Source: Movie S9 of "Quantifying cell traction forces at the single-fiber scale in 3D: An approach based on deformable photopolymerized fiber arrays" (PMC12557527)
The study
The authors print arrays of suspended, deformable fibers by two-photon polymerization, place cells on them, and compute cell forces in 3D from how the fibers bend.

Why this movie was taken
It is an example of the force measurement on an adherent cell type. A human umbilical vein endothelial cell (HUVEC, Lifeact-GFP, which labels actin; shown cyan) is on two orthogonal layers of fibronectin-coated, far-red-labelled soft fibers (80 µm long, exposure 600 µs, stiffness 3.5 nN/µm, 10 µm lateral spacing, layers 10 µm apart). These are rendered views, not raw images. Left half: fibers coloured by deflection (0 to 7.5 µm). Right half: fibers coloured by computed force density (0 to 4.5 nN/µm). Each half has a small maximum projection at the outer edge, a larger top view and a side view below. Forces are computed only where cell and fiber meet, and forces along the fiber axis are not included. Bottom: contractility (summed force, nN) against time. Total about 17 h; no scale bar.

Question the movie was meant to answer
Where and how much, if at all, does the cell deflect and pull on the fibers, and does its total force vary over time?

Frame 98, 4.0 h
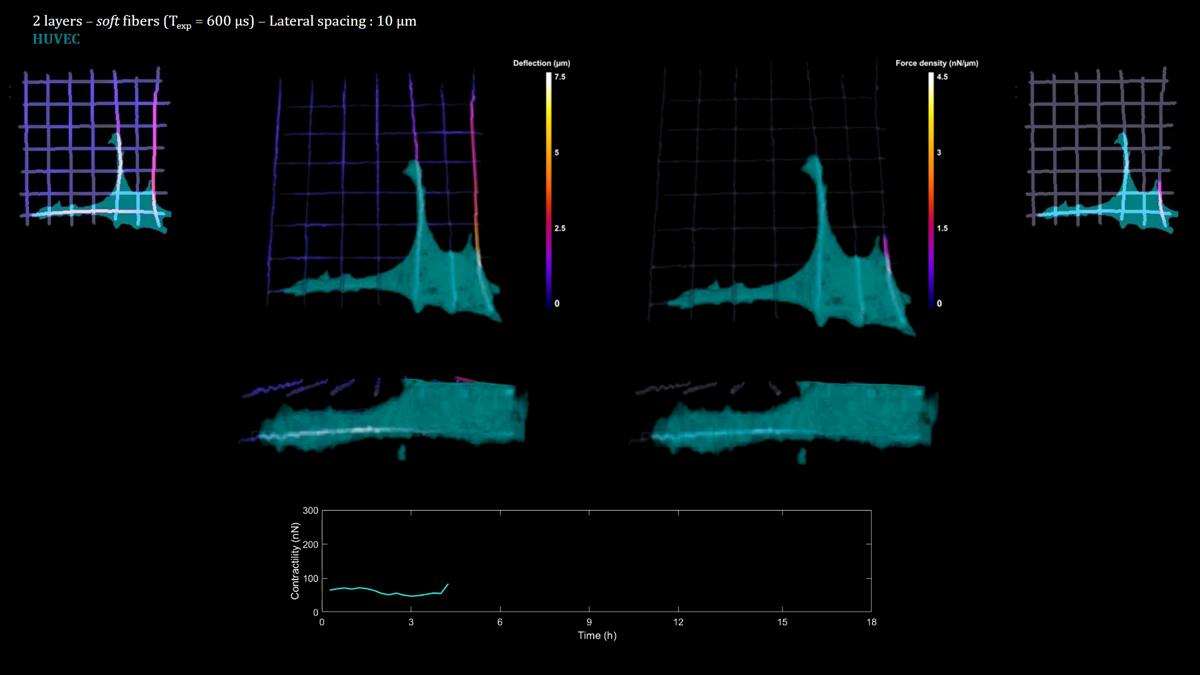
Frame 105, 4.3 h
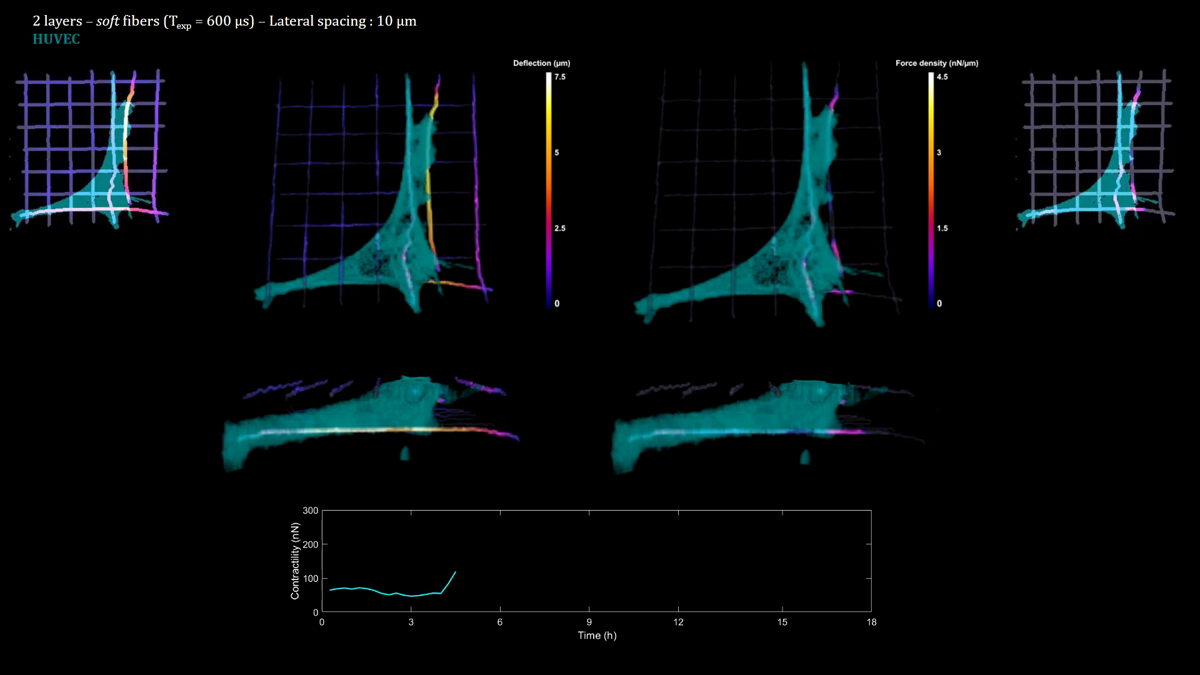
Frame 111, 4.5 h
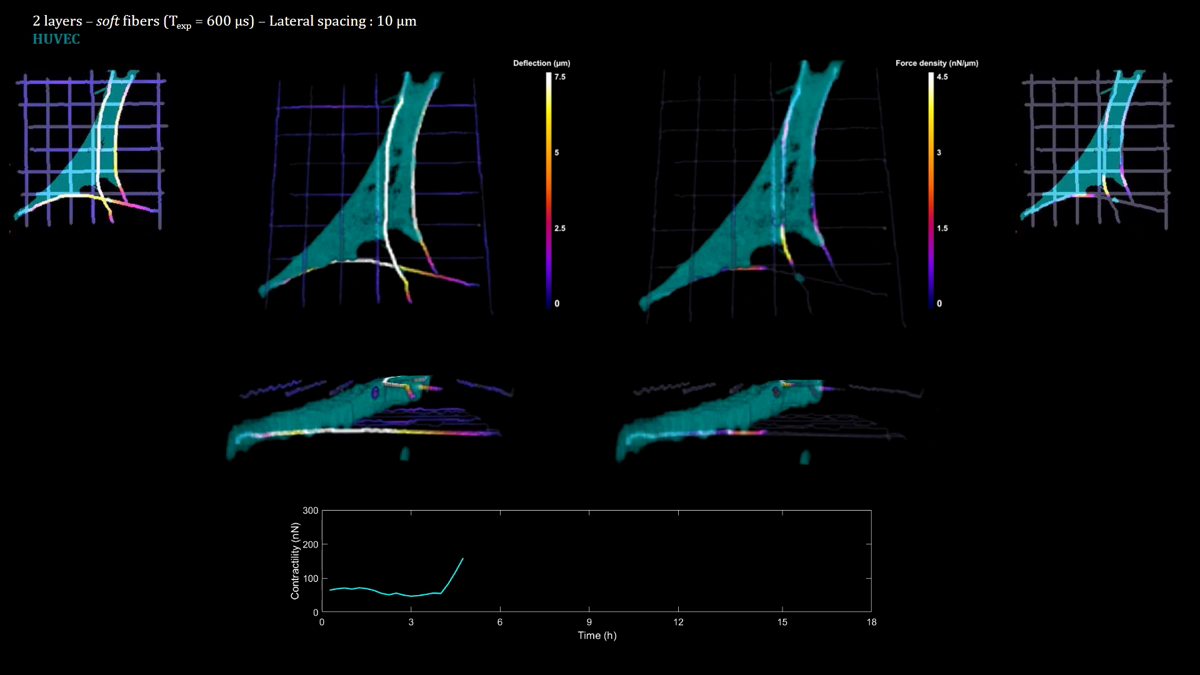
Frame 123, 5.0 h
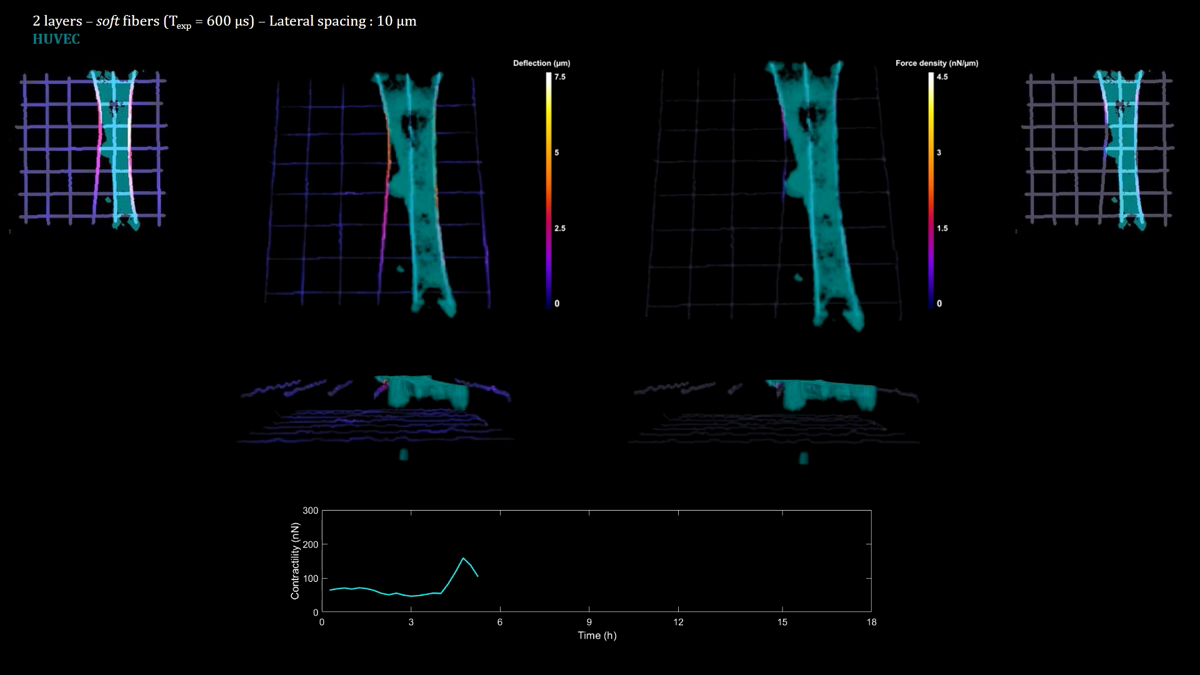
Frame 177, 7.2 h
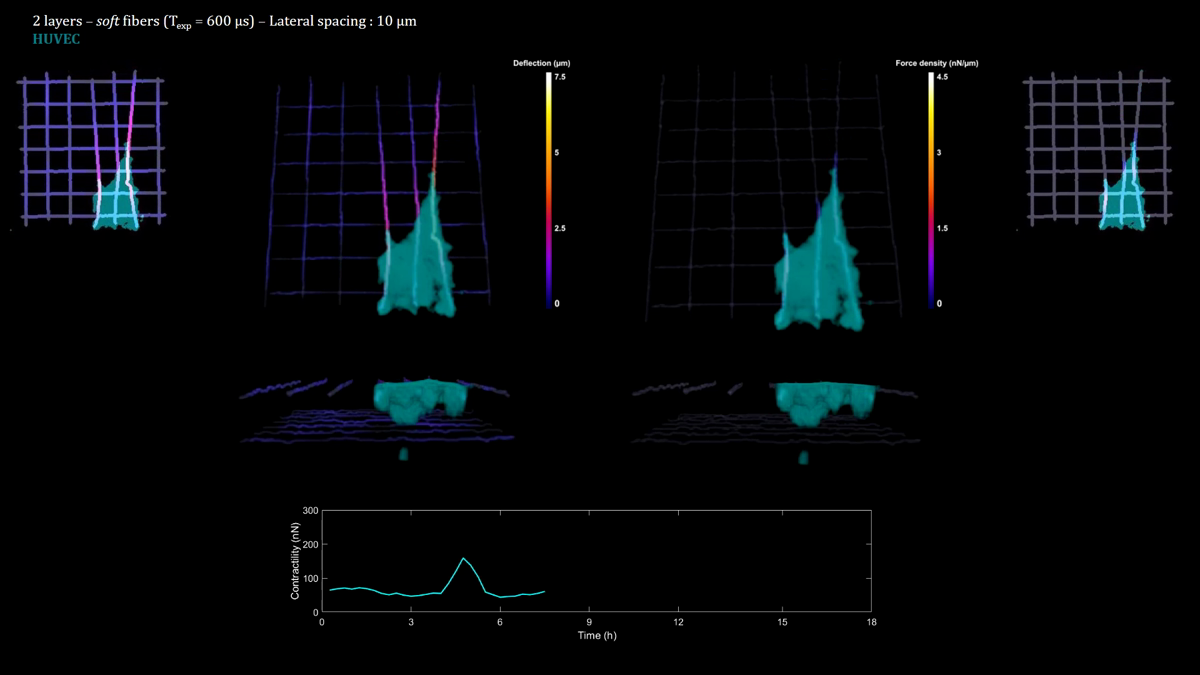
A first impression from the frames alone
The cell may use the fiber supports as a hidden anchor and as a route between layers. Seen: at 3.9 h the gathered cell fills the height between both layers as a steep wall at the near end; at 8.7 h a straight column drops there; at 9.3 h a tall sheet stands over the edge fiber. Arm tips often carry blobs at or beyond the drawn fiber ends (about 5.3 h), and at 11.2-11.6 h an arched strip joins two tips beyond the sheet's edge. Inference: the cell may adhere to the structure holding the fibers, which would guide it downward and absorb force that is never counted. Supports are not rendered, so this is unconfirmed. The contacts after 11 h form mid-span, so supports cannot be the only route.

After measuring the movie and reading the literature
Cells reach supports but need not use them
In a companion movie where the supports are visible an endothelial cell clearly reaches them, but descent beside a support was seen in only one of three cells compared, and whether any cell grips or pulls on the supports is untested.

The question was whether this endothelial cell uses the unseen structure holding the fibers as an anchor and as a way down. Three tests would be needed: adhesion at the wall, force on the wall, and the place of layer changes. The first two cannot be run on rendered movies. The third was run and does not favor the claim.

The shapes are real. At 3.8 h a steep block joins both layers at the near end, at 8.5 h a column reaches the near-edge lower fiber, at 9.2 h a tall sheet stands over it. My one automatic height measure agrees at 3.8 h but does not separate the 8.5 h column from an upper-only view. Tips pass the drawn ends by only about 0-4 µm, and limits pile up at fixed pixels: a wall or the border of the processed volume.

The supports are described: anti-adhesive walls in which the fibers end, with minimal adhesion stated and a checkerboard control, in slightly different resins, showing HUVECs on the fiber-type resin.

Contact with a wall is seen in one cell, S2. At the bottom wall its end lies within 0.5 µm of the face in 21 of 58 frames, passes it in 2, falls 0.6-1.9 µm short in 11 and is farther in 24. At the right wall, in seven hand-picked frames, 83-93% of the edge is at the face or past it in four, 42% and 20% in two, 0% in one. Some signal lies over the wall, up to 2.6 µm in. This counts against a wall that cells never touch, and leaves weak adhesion open.

The route idea: two of three S9 entries are beside the near support and one is interior. No far-end descent was seen, with the cell at that limit in 46 of 69 views. In 0 of 2 other cells (S11, S12) was the first entry beside a support, though a near-side fiber was also deflected in S11. Three cells cannot exclude a weak preference. Capture of a separate layer by swinging protrusions is published for other cells (PMC7374753).

On uncounted force, the authors summed vectors for what appears to be this cell: near zero on one layer, about 100 nN at 4.8 h, assigned to axial pull. The arm tip is then at the left limit, so, as inference, wall pull would leave the same residual.

Conclusion: contact is seen in another cell of the same kind; guidance is not supported; anchoring is untested. What is new is small: a flush-contact measurement and an entry tally.

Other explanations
1. Adhesive wall anchor carrying uncounted force (about 20%, untested). For: edges flush with the wall and some signal over it in one S2 cell; in S9 at 4.25-4.9 h the arm tip is at the left limit, 11-14 px. Against: repellent resin, minimal adhesion stated, checkerboard control. That control used 5% and 30% PETA, unlike the scaffold's 15% and 10%, and lasted two hours, so it is not decisive. Residual force cannot separate wall pull from axial pull.
2. Supports as a route between layers (about 10%). For: 2 of 3 S9 entries are beside the near support. Against: 1 of 3 S9 entries is interior, 0 of 2 other cells entered first beside a support, and no far-end descent was seen. If all 7 lower fibers were equally likely, 2 or more of 3 at an edge fiber has probability about 0.2 (my calculation; assumes independent events). Too few to show or exclude a weak preference.
3. Rendering or cropping explains the overshoot and straight vertical sides (about 50% for those details; may coexist with any reading). For: fixed limits, fiber ends set by threshold segmentation. It cannot make the column or sheet, which coincide with bending of the edge fiber.

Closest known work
Nearest overall: PMC12557527 (source, opened). Same cells and scaffold; already gives repellent walls, layer transitions and the force-sum test. Left as new: only the measurement that one S2 cell often lies flush with the visible wall, and the S9/S11/S12 tally of where entries occur.
PMC7374753 (opened): nearest independent result. Fibroblastic cells on suspended fibers send swinging twines that engage and pull a fiber layer 6 µm away, without a support. Different cells and fibers.
PMC2843632 (opened): fibroblasts in microwells with fibronectin on the walls; differs because the walls are adhesive.
Abstracts only: PMC10497540 (protrusions coiling on fibers), PMC8198338 (printed cell-repellent structures).

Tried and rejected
Automatic row-by-row lower-fiber contact in the projection was dropped: both layers project together and the script stopped on an empty mask. Lowest cyan pixel in the side view separates many views but depends on perspective and was not used as height; 3.8 h and 4.0 h are clear (457, 449), but upper-only 7.2 h (423) overlaps the column at 8.5 h (425) and the interior entry at 11.0 h (422), so this measure does not by itself confirm the latter two. They rest on the rendered views. Absolute scale of the projection was not trusted: S1's bar gives about 12 µm for nominal 10 µm by my pixel reading. Wall-profile readings that include the scale bar were ignored. Force balance could not be recomputed from rendered magnitudes. Searches were few and word-based.

